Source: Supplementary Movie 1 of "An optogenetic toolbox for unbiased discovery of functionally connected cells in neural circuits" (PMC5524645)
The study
The authors build genetic tools for larval zebrafish in which single neurons carrying a light-gated channel (ChrimsonR) are stimulated with light while calcium sensors (GCaMP6) report activity in other neurons.

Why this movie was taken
It is a behavioral test of ChrimsonR in zebrafish, made before the circuit mapping. A 5-day-old larva expresses ChrimsonR-tagRFP in premotor neurons of the nMLF (a midbrain nucleus). Its head is embedded in agarose and its tail is free. A 50 µm optic fiber directs 638 nm light (0.1 mW) at the nMLF region and is moved in a vertical direction; light exposure starts at 2.6 s. Single grayscale view, head left, tail right; no fluorescent reporter is displayed. The opening frame carries yellow labels for the optic fiber (drawn as a red bar) and the agarose; later frames carry a clock in seconds, reading 37.44 s at the end. Many frames are repeats. Frame rate and scale are not given.

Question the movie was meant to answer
Does light delivered to the region of the ChrimsonR-expressing cells affect the larva's tail, and if so, when and how?

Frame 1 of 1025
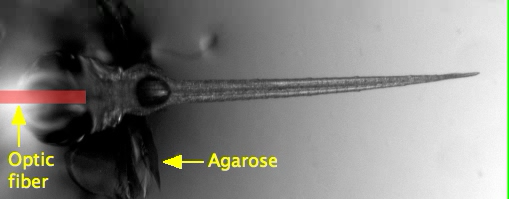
This 5-day-old zebrafish larva is at rest: its tail lies nearly straight behind the swim bladder, with no bend along the trunk, so neither side's axial muscle is visibly contracting more than the other. One still frame cannot exclude activity too weak to move the tail. The head is held by the agarose, leaving the tail as the free readout of motor output.

From other work, nMLF neurons in the midbrain send axons through the hindbrain into the spinal cord, where they excite motor circuits and help set swimming drive, tail-beat frequency and posture. Spinal circuits convert such descending drive into alternating left-right motor neuron firing, and the muscle blocks bend the tail in waves. Larvae normally swim in short bouts separated by rest, so a still tail is an ordinary baseline.

The experiment asks whether driving these cells is enough to move the tail. In 638 nm light, ChrimsonR should open and pass cations, depolarizing the nMLF neurons. The fiber, drawn over the head, is due to deliver light only from 2.6 s. Timing will matter, because larvae also swim spontaneously and may see red light with their eyes. The expressing cells themselves are not displayed, so their activation must be inferred from the tail.

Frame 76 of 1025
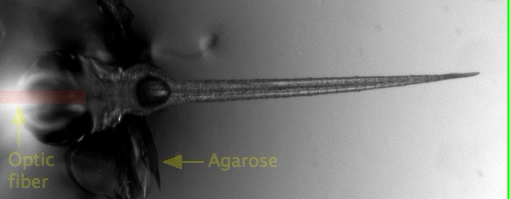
The larva shows no change: its tail holds the same nearly straight line from swim bladder to tip, with no bend on either side, so there is no sign of a swim bout or of a one-sided turn. The fading fiber drawing is only annotation and says nothing about light reaching the nMLF.

This stillness adds little to the baseline. No clock has appeared yet, and the opening is probably one held image under the labels, so these frames may not represent real elapsed time in the animal. They therefore cannot tell us how often this larva swims spontaneously. The useful comparison will be between tail movement in the brief clocked period before 2.6 s and movement after it. If the channels stay closed in the dark, as expected for ChrimsonR, the nMLF neurons should so far be firing only at their own spontaneous level, which the movie does not show.

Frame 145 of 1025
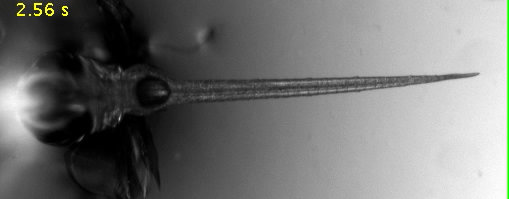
The larva stays at rest through the clocked period before stimulation, with its tail in the same straight posture from 0.24 to 2.56 s. The spinal circuits show no sign of driving a bout, and there is no lasting one-sided contraction of the axial muscle. This is the real dark-state baseline. It suggests that any ChrimsonR current or spontaneous nMLF firing present is too weak to move the tail visibly, though nMLF activity itself is not displayed.

The bright glow in front of the head is already there, so it is probably imaging illumination rather than the stimulus. It has not triggered movement here.

Just over two seconds of quiet is a short control, since in other work resting larvae can pause this long between spontaneous bouts. Clock readings suggest distinct images about 0.08 s apart. That is enough to time a bout's onset or a held bend, but too slow to follow individual beats, which typically exceed 20 per second in larvae.

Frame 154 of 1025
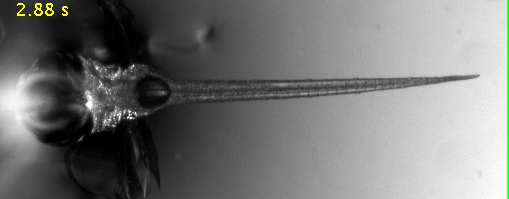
The stimulus light has now come on, but the larva has not responded: its tail stays essentially straight from 2.64 to 2.88 s, with at most a very slight tip shift too small to call a bend. Tissue from the back of the head to the swim bladder brightens abruptly between 2.56 and 2.64 s and then stays bright. This is probably laser light scattered by tissue, not a readout of neuronal activity.

ChrimsonR typically opens within milliseconds, and descending spikes reach the spinal cord quickly. A quarter second of stillness therefore suggests that the nMLF neurons are getting too little light, or that their drive is still building toward the threshold for moving the tail. The brightest spot lies just behind the eyes and to one side of the midline, so the fiber may not yet be well aimed, though surface scatter does not show the dose at depth. Light onset itself has not triggered a startle, but a slower visual response remains possible.

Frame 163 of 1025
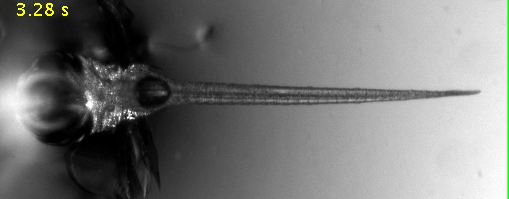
The larva has begun a slow, one-directional tail movement. From 2.88 to 3.28 s the tail swings steadily toward the side of the midline carrying the brightest laser scatter, about 3° in all, while the head and swim bladder stay put. Most of the change arises over the front part of the tail, and the rear is carried along nearly straight.

This is not a visible swim bout, which would show large, alternating bends, nor a startle, which would be abrupt. The steady progress suggests slightly greater tone in the axial muscle on that side, or relaxation opposite, since the tail started a little off-axis. In other work, nMLF neurons project mainly to the same side of the cord, and one-sided stimulation produces smooth steering bends. Weak, asymmetric ChrimsonR activation would fit, but a spontaneous postural shift or visual response remains possible. The slight tip shift noted earlier may have been its start; whether the bend continues beyond the body axis is the next test.

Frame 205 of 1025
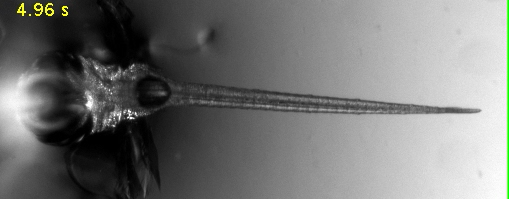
The larva keeps bending its tail toward the side with the brightest laser scatter, and the movement is slowing toward a held posture. From 3.28 to 4.96 s the tail turns a further 3 to 4°. About a third of the tip's travel is complete by 3.52 s, and little is added after 4.64 s. The bend remains concentrated near the tail base, with the rear carried along almost unchanged in shape.

The tail now points slightly to that side of the body axis, which makes simple relaxation of opposite muscle less likely and favors active one-sided tone. Slow axial muscle fibers, driven by low-threshold motor neurons, could provide this; the slowing would fit steady drive balanced by tissue stiffness.

Persistence under light strengthens the case for weak, asymmetric nMLF activation, probably without enough drive to trigger swimming: no alternating bends appear. Visual or spontaneous postural change remains possible. Reversal with fiber movement or light-off would be more telling.

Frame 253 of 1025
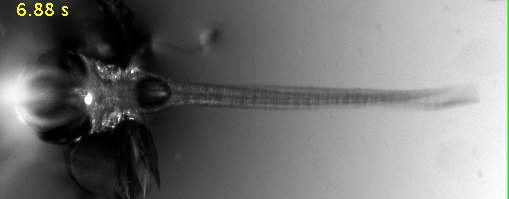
The larva has switched from holding a slow bend to what is most likely swimming. After a brief pause its tail resumes the same-sided drift, peaking about 8.5° past rest near 6.4 s. From 6.64 s the tail blurs and leaves that posture, and by 6.88 s it lies near the body axis, smeared along most of its length, with two ghost positions toward the tip. This suggests that left and right axial muscle are contracting alternately, faster than one exposure can resolve, with amplitude growing toward the tip as in a forward swim. A small flap beside the trunk on the side away from the scatter, probably the pectoral fin, swings outward at the same time; larvae use these fins in slow swimming (PMC3281131).

From about 5.5 to 6.4 s the scatter behind the eyes tightens and shifts toward the midline, together with the glow over the head, so the fiber has probably moved across the head. Redistributed ChrimsonR drive could have recruited more nMLF neurons, perhaps on both sides, and engaged spinal rhythm circuits. The bout follows the shift within a few tenths of a second, which favors a light effect, but one bout could still be spontaneous or visual.

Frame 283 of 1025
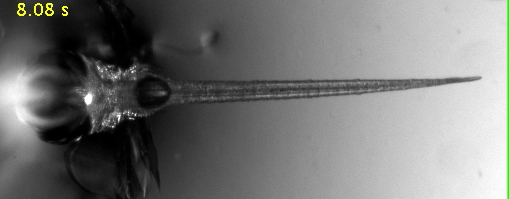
The larva has stopped the likely swim bout and is left near its resting posture, from which a slow drift begins. The tail is sharp again by 7.04 s and stays so, so rapid left-right contraction has ceased and the bout lasted only about 0.3 to 0.4 s. The probable pectoral fin away from the scatter swings out a second time, near 7.1 s, and folds back by about 7.4 s, slightly outlasting the tail beats.

At 7.04 s the front tail lies near the axis, with the tip curled away from the side of brightest laser scatter. Through 8.08 s the front tail drifts about 2° in that direction while the terminal curl straightens, so the rear changes little overall. The pre-bout bend of about 8.5° is gone, leaving the tail within 1° of rest. Passive recoil would probably finish sooner, so axial muscle tone is likely changing gradually: fading on the scatter side, or rising opposite.

The laser stays on, so light alone is sustaining neither swimming nor the earlier bend. The scatter remains in its new position nearer the midline, so ChrimsonR drive on the original side may have fallen. Channel desensitization, neuronal adaptation, spinal bout-ending inhibition, or a spontaneous bout that reset posture could also explain this.

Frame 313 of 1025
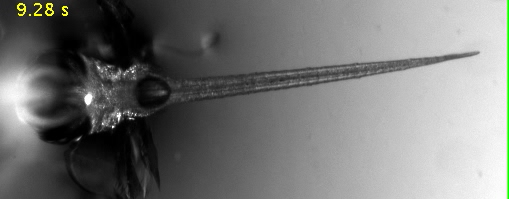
The larva is now bending its tail actively away from the side of brightest laser scatter. From 8.08 to 9.28 s the tail swings another 4 to 5°, soon reaching a nearly even 3.5 to 4° per second and easing perhaps only at the end. The bend again sits near the tail base, and the rear is carried along almost straight. No blurred or alternating bends appear, so the swim rhythm stays off.

The tail crosses its original resting angle near 8.3 s and ends about 3.5° beyond it, without slowing as it passes rest. Elastic recoil or simple loss of scatter-side drive should have stopped there, so muscle on the opposite side is probably contracting, most likely through slow fibers.

The scatter spot holds the position nearer the midline that it took up just before the swim bout. The changed fiber aim could therefore be favoring the opposite nMLF, and in other work nMLF neurons support bending toward their own side (PMC10006170). Falling ChrimsonR current or adaptation on the first side could help but cannot carry the tail past rest. The delay of more than a second after the shift leaves a spontaneous or visual posture change possible.

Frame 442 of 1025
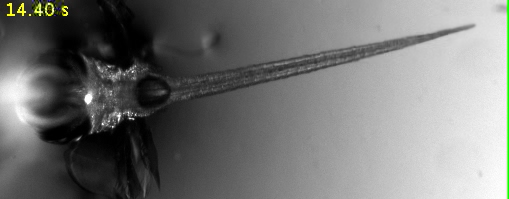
The larva deepens its bend away from the side of brightest laser scatter. The tail turns about 5° further from 9.28 to 14.40 s, taking it roughly 9° past its resting angle, so axial muscle on the opposite side is probably still contracting, most likely through slow fibers. More than half of the turn is complete by 11.04 s; the rest creeps on at under 1° per second, as expected if muscle tone is increasingly balanced by tissue stiffness. The tail bends near its base and stays nearly straight and sharp behind, with no sign of swim beats.

Fading ChrimsonR current on the scatter side cannot alone explain a bend this far past rest. The opposite nMLF may now be the more strongly driven: the scatter spot stays where it moved before the swim bout, nearer the midline, and the bend grows under this steady aim. The spot still lies on its original side of the midline, but surface scatter is a poor guide to which deep neurons are lit. A spontaneous or visually driven steering posture remains possible.

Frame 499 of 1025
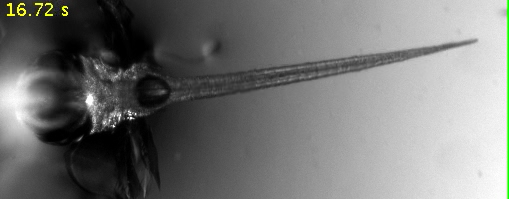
The larva has abruptly begun to release or oppose its bend away from the original scatter side. The tail creeps about 1° further by 15.60 s, reaching about 10° past rest, then holds until about 16.25 s. From 16.32 s it swings back roughly 3 to 4° by 16.72 s, accelerating to about 12° per second, faster than any earlier slow bend. The tail pivots near its base and stays sharp, with no sign of swim beats. It is still about 6° short of its resting angle, so loss of slow-fiber tone plus elastic recoil could suffice, without new contraction on the scatter side.

The stimulus visibly changes first: from about 15.8 to 16.3 s the compact scatter spot softens and spreads back toward its own side, the glow over the head shifts the same way, and tissue on that side brightens. The fiber has probably moved most of the way back, taking ChrimsonR drive away from the opposite nMLF and returning it toward the scatter side. The tail reverses within a few tenths of a second, in the direction expected from same-side nMLF steering. This is the tightest match so far between fiber position and posture, but vision or spontaneous change is not excluded.

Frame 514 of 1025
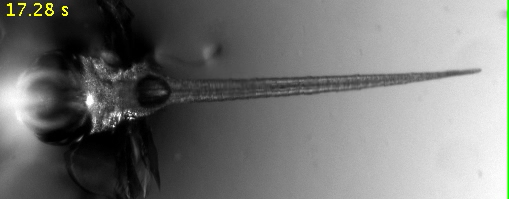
The larva swings its tail back to rest fast enough that it is probably contracting axial muscle on the scatter side, not merely letting go. The tail turns about 6° further that way from 16.72 to 17.28 s, slowing only from about 12 to 8° per second. It arrives within 1° of its resting angle and has not yet clearly crossed it. Elastic recoil should fade almost completely near rest, whereas the tail is still moving at about 8° per second, so active one-sided tone is the better reading; crossing rest would settle it. The tail again pivots at its base with the rear carried along nearly unchanged, and no beats are visible, which favors sustained one-sided tone over swim rhythm.

The scatter pattern now stays much the same, so the movement continues after the likely fiber shift, as expected if same-side nMLF drive has been raised and is recruiting motor neurons. The swing is faster than the first bend after light onset, which peaked near 7 to 8° per second, perhaps because elastic recoil from the opposite bend adds to muscle force here. A visual response or spontaneous steering remains possible.

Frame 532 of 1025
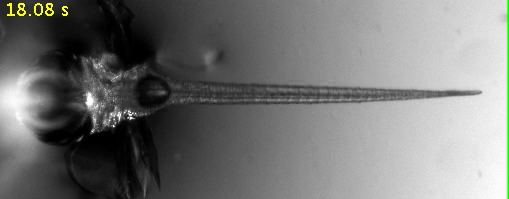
The larva keeps contracting axial muscle on the scatter side, and the bend is now clearly active. The tail swings about 4° further that way from 17.28 to 18.08 s, crossing its resting angle near 17.35 s without pausing and leaving it about 3° behind, where recoil alone could not carry it. The tail still pivots near its base and stays sharp, with no swim beats.

The movement slows from roughly 8° per second at first to 3 to 4° per second at the end, without stopping. This fits slow-fiber tone that is increasingly balanced by tissue stiffness, as in the first bend after light onset. The angle is still well short of that bend's peak.

The scatter pattern changes little, so the larva's response is still unfolding under nearly constant light. Sustained same-side nMLF drive could account for this second scatter-side bend, and its return with the fiber's return strengthens the case for a light effect. The nMLF neurons' activity is not displayed, and a spontaneous or visual steering posture could look the same.

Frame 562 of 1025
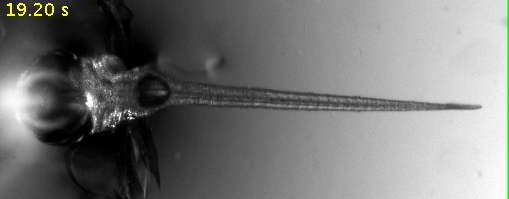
The larva is still contracting axial muscle on the scatter side: its tail turns about 3° further that way from 18.08 to 19.20 s. The pace is roughly 2 to 3° per second and does not fall steadily, so the earlier slowing has not ended in a held posture. Slow-fiber tone may still be rising, through growing motor neuron recruitment or gradual summation of descending drive, although tissue held under steady tension can also creep. The tail remains sharp and bends mainly near its base, with no swim beats.

The tail is now about 6° past its resting angle, approaching but not yet at the roughly 8.5° peak of the first scatter-side bend. The first bend preceded the likely swim bout, while this one has not triggered swimming so far. The scatter pattern is nearly unchanged, consistent with sustained same-side nMLF activation, though visual or spontaneous steering is not excluded.

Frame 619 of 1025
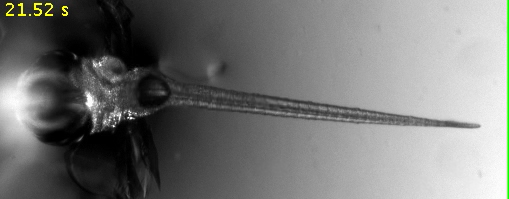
The larva is still pulling its tail toward the scatter side, now as a slow creep. From 19.20 to 21.52 s the tail turns a further 3 to 4°, easing from about 3 to between 1 and 1.5° per second. It is nearly 10° past its resting angle, beyond the first bend's peak, yet no swim beats appear. Steering posture can therefore grow without visible swim rhythm.

The bend stays just behind the swim bladder, with the rear carried along straight. In other work, nMLF neurons are part of the pathway that bends the body near the swim bladder through the posterior hypaxial muscles, including their slow fibers (PMC10006170), a plausible actuator here alongside slow axial fibers.

The scatter pattern is nearly unchanged since the likely fiber shift, consistent with lasting same-side ChrimsonR drive. A rounded structure beside the opposite flank, possibly the pectoral fin base or loose agarose, creeps inward meanwhile, so a small mechanical contribution is not excluded, although nearby material also drifted before the light while the tail stayed still. A sustained visual or spontaneous steering posture also remains possible.

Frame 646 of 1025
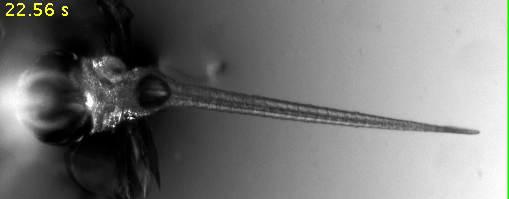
The larva adds a little more bend toward the scatter side as it eases toward a held posture. The tail turns only about 1° from 21.52 to 22.56 s, taking it roughly 11° past its resting angle. The pace stays near 1 to 1.5° per second until about 22.1 s and then falls to about half a degree per second.

This gradual slowing needs no new recruitment: steady muscle tone approaching balance with tissue stiffness, or creep under constant tension, would both produce it. The tail still pivots behind the swim bladder, its rear straight and sharp, with no swim beats.

The scatter pattern is unchanged, so tonic same-side nMLF drive remains plausible. The near-plateau, however, adds no new evidence separating ChrimsonR activation from a visual or spontaneous steering posture.

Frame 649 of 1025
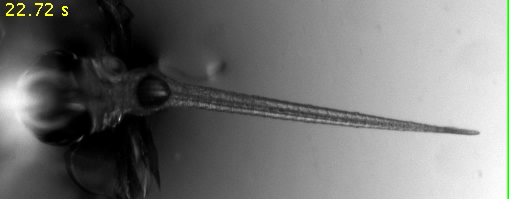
The larva still holds its bend toward the scatter side, although the stimulus light has just gone out. Scatter from the tissue between the eyes and the swim bladder disappears between 22.64 and 22.72 s, while the glow in front of the head persists. This all-at-once loss points to the laser switching off rather than the fiber moving, and it supports the earlier reading that the brightening was scattered laser light.

The tail shows no measurable recoil, and no swim beats appear, but under a tenth of a second of darkness is too short to judge. ChrimsonR is known to close within tens of milliseconds, so any light-driven current in the nMLF should soon end. Slow muscle and lingering network activity could maintain tension longer.

This is the light-off test awaited earlier. Prompt return toward rest would favor light-driven tone, although a visual response to dimming could also contribute; a long-held bend would suggest persistent activity or a spontaneous posture.

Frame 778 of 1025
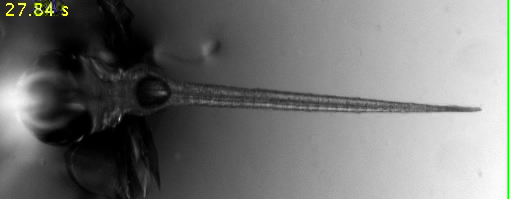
The larva is letting go of its scatter-side bend in the dark, but only gradually. The tail holds its angle for about 0.3 s after light-off, then begins to return near 23.0 s. By 27.84 s it has come back 4 to 5°, fastest near 23.7 s at between 1.5 and 2° per second and later about 0.5° per second. It is still roughly 7° past its resting angle, so fading muscle tone plus elastic recoil is enough, without contraction opposite. The tail again pivots behind the swim bladder, with no swim beats.

The bend stops growing at light-off and reverses within a few tenths of a second, a delay like that between light onset and the first bend, which strengthens the case that light sustained the posture. Yet ChrimsonR closure and muscle relaxation should both be much faster than the full return. The nMLF or spinal motor neurons may therefore keep firing at a declining rate, or long-stretched tissue may recoil slowly. The result falls between prompt return and lasting hold. A visual response to dimming or a chance postural shift could still contribute.

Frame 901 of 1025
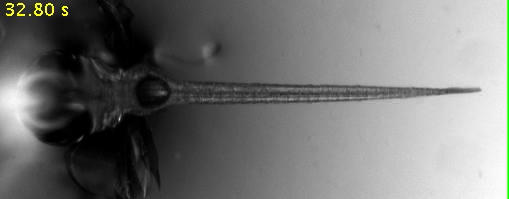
The larva keeps releasing its scatter-side bend in the dark, and the return has not continued to ease. From 27.84 to 32.80 s the tail turns another 4° or so toward rest at about 0.8° per second on average, even quickening to a little over 1° per second near 31 to 32 s. It remains roughly 3° short of its resting angle, so active contraction on the opposite side is not required. The tail still turns from just behind the swim bladder, its rear carried along sharp and nearly straight, with no swim beats.

Simple elastic recoil should slow as the bend shrinks, so a return that holds or gains speed is hard to explain by stretched tissue alone and favors gradually falling muscle tone. ChrimsonR current should have ended seconds ago; nMLF or spinal motor neurons may be winding down slowly, or opposing tone may be rising. Neither is displayed. The continued return fits removal of light-driven drive, but its slowness leaves a visual response or spontaneous postural change possible. Whether the tail stops at rest or passes it is the next test.

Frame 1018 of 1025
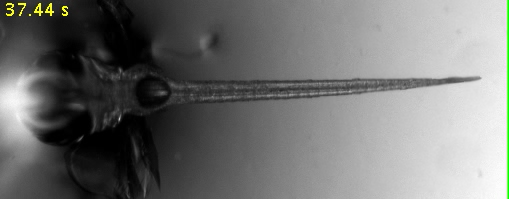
The larva nearly completes its return to rest in the dark. From 32.80 to 37.44 s the tail turns about 2° more, easing from roughly 0.7 to 0.3° per second or less, which leaves it about 1° short of its resting angle. The tail remains sharp and pivots behind the swim bladder, with no swim beats.

This final slowing without overshoot is what fading muscle tone plus elastic recoil would produce, and opposing contraction is not needed. Recoil alone still does not explain the quicker stretch near 31 to 32 s, and a recovery lasting nearly 15 s after light-off far outlasts ChrimsonR closure. Slowly declining nMLF or spinal motor neuron firing therefore probably contributes, though neither is displayed.

Overall, the tail bent after light onset, changed direction after the fiber apparently moved toward the midline, swung back when it returned, and relaxed after light-off. That pattern supports light-driven steering through the nMLF, with direction set by where the light falls. One larva without an opsin-free control cannot exclude vision or heating, and the single likely swim bout remains ambiguous.

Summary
In this larva, midbrain nMLF neurons should excite spinal motor circuits, which set muscle tone on each side of the tail; known wiring is mainly same-sided. ChrimsonR should depolarize these neurons in 638 nm light, but neither their activity nor the spinal cord's is displayed. The larva was still from 0.24 to 2.56 s. Light came on by 2.64 s, and by 3.28 s the tail was bending slowly toward the side with the brightest laser scatter, a bend that peaked about 8.5° past rest near 6.4 s. Meanwhile, from about 5.5 to 6.4 s, the scatter and the glow over the head shifted toward the midline, so the fiber probably moved. A probable swim bout, seen as a blurred tail with a swing of what is probably a pectoral fin, occurred from 6.64 to 6.96 s. The tail then turned the other way, crossing its resting angle near 8.3 s and reaching about 10° beyond it by 15.6–16.2 s. The fiber apparently moved most of the way back at about 15.8–16.3 s; the tail swung back from about 16.3 s, crossed rest near 17.35 s, and was about 11° past rest on the scatter side by 22.56 s. After light-off, between 22.64 and 22.72 s, the bend held for about 0.3 s, then relaxed over nearly 15 s to about 1° from rest.

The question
Partly. Tail posture clearly changes while the light is on. The larva is still before light (frame 145), bends within about 0.2–0.6 s of onset (frames 154–205), turns to the opposite side after the first fiber shift (frames 283–442), swings back after the second (frames 499–646) and relaxes in the dark (frames 649–1018). The main effect is slow, sustained bending near the tail base, with only one likely swim bout (frame 253). This supports light-driven steering, with direction probably set by fiber position. The movie does not show that ChrimsonR neurons cause it: there is one larva, a baseline of about 2.5 s, no opsin-free control and no directly displayed fiber track. Vision, heating or spontaneous movement remain possible.

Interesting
First, both reversals followed apparent fiber shifts in opposite directions: toward the midline at about 5.5–6.4 s, and back at 15.8–16.3 s. Fiber movement may have changed which side's nMLF received more light. The second reversal began within a few tenths of a second; the first came only after the bout, more than a second later. Confidence is moderate, since scatter does not show dose at depth and the spot never visibly crossed the midline. Test by tracking the fiber and lighting left and right nMLF separately, with and without one side ablated.

Second, the bend began to relax about 0.3 s after light-off but took many seconds to do so, far longer than ChrimsonR closure, and the return even quickened briefly near 31–32 s. Motor circuits may keep firing, while slow tissue recoil alone fits poorly. The slow return is clear; its cause is uncertain. Test with motor neuron recordings after light-off, and by blocking neuromuscular transmission while the tail is held bent.

Third, a larger late bend came without visible swimming, although the smaller first bend preceded the probable bout, which followed the first fiber shift. Posture and swim rhythm may have separate recruitment thresholds or pathways, or the changing light may have mattered more than its level. Confidence is low, with one bout and slow sampling. Test with graded light, repeated trials and high-speed video in opsin-positive and opsin-negative siblings.

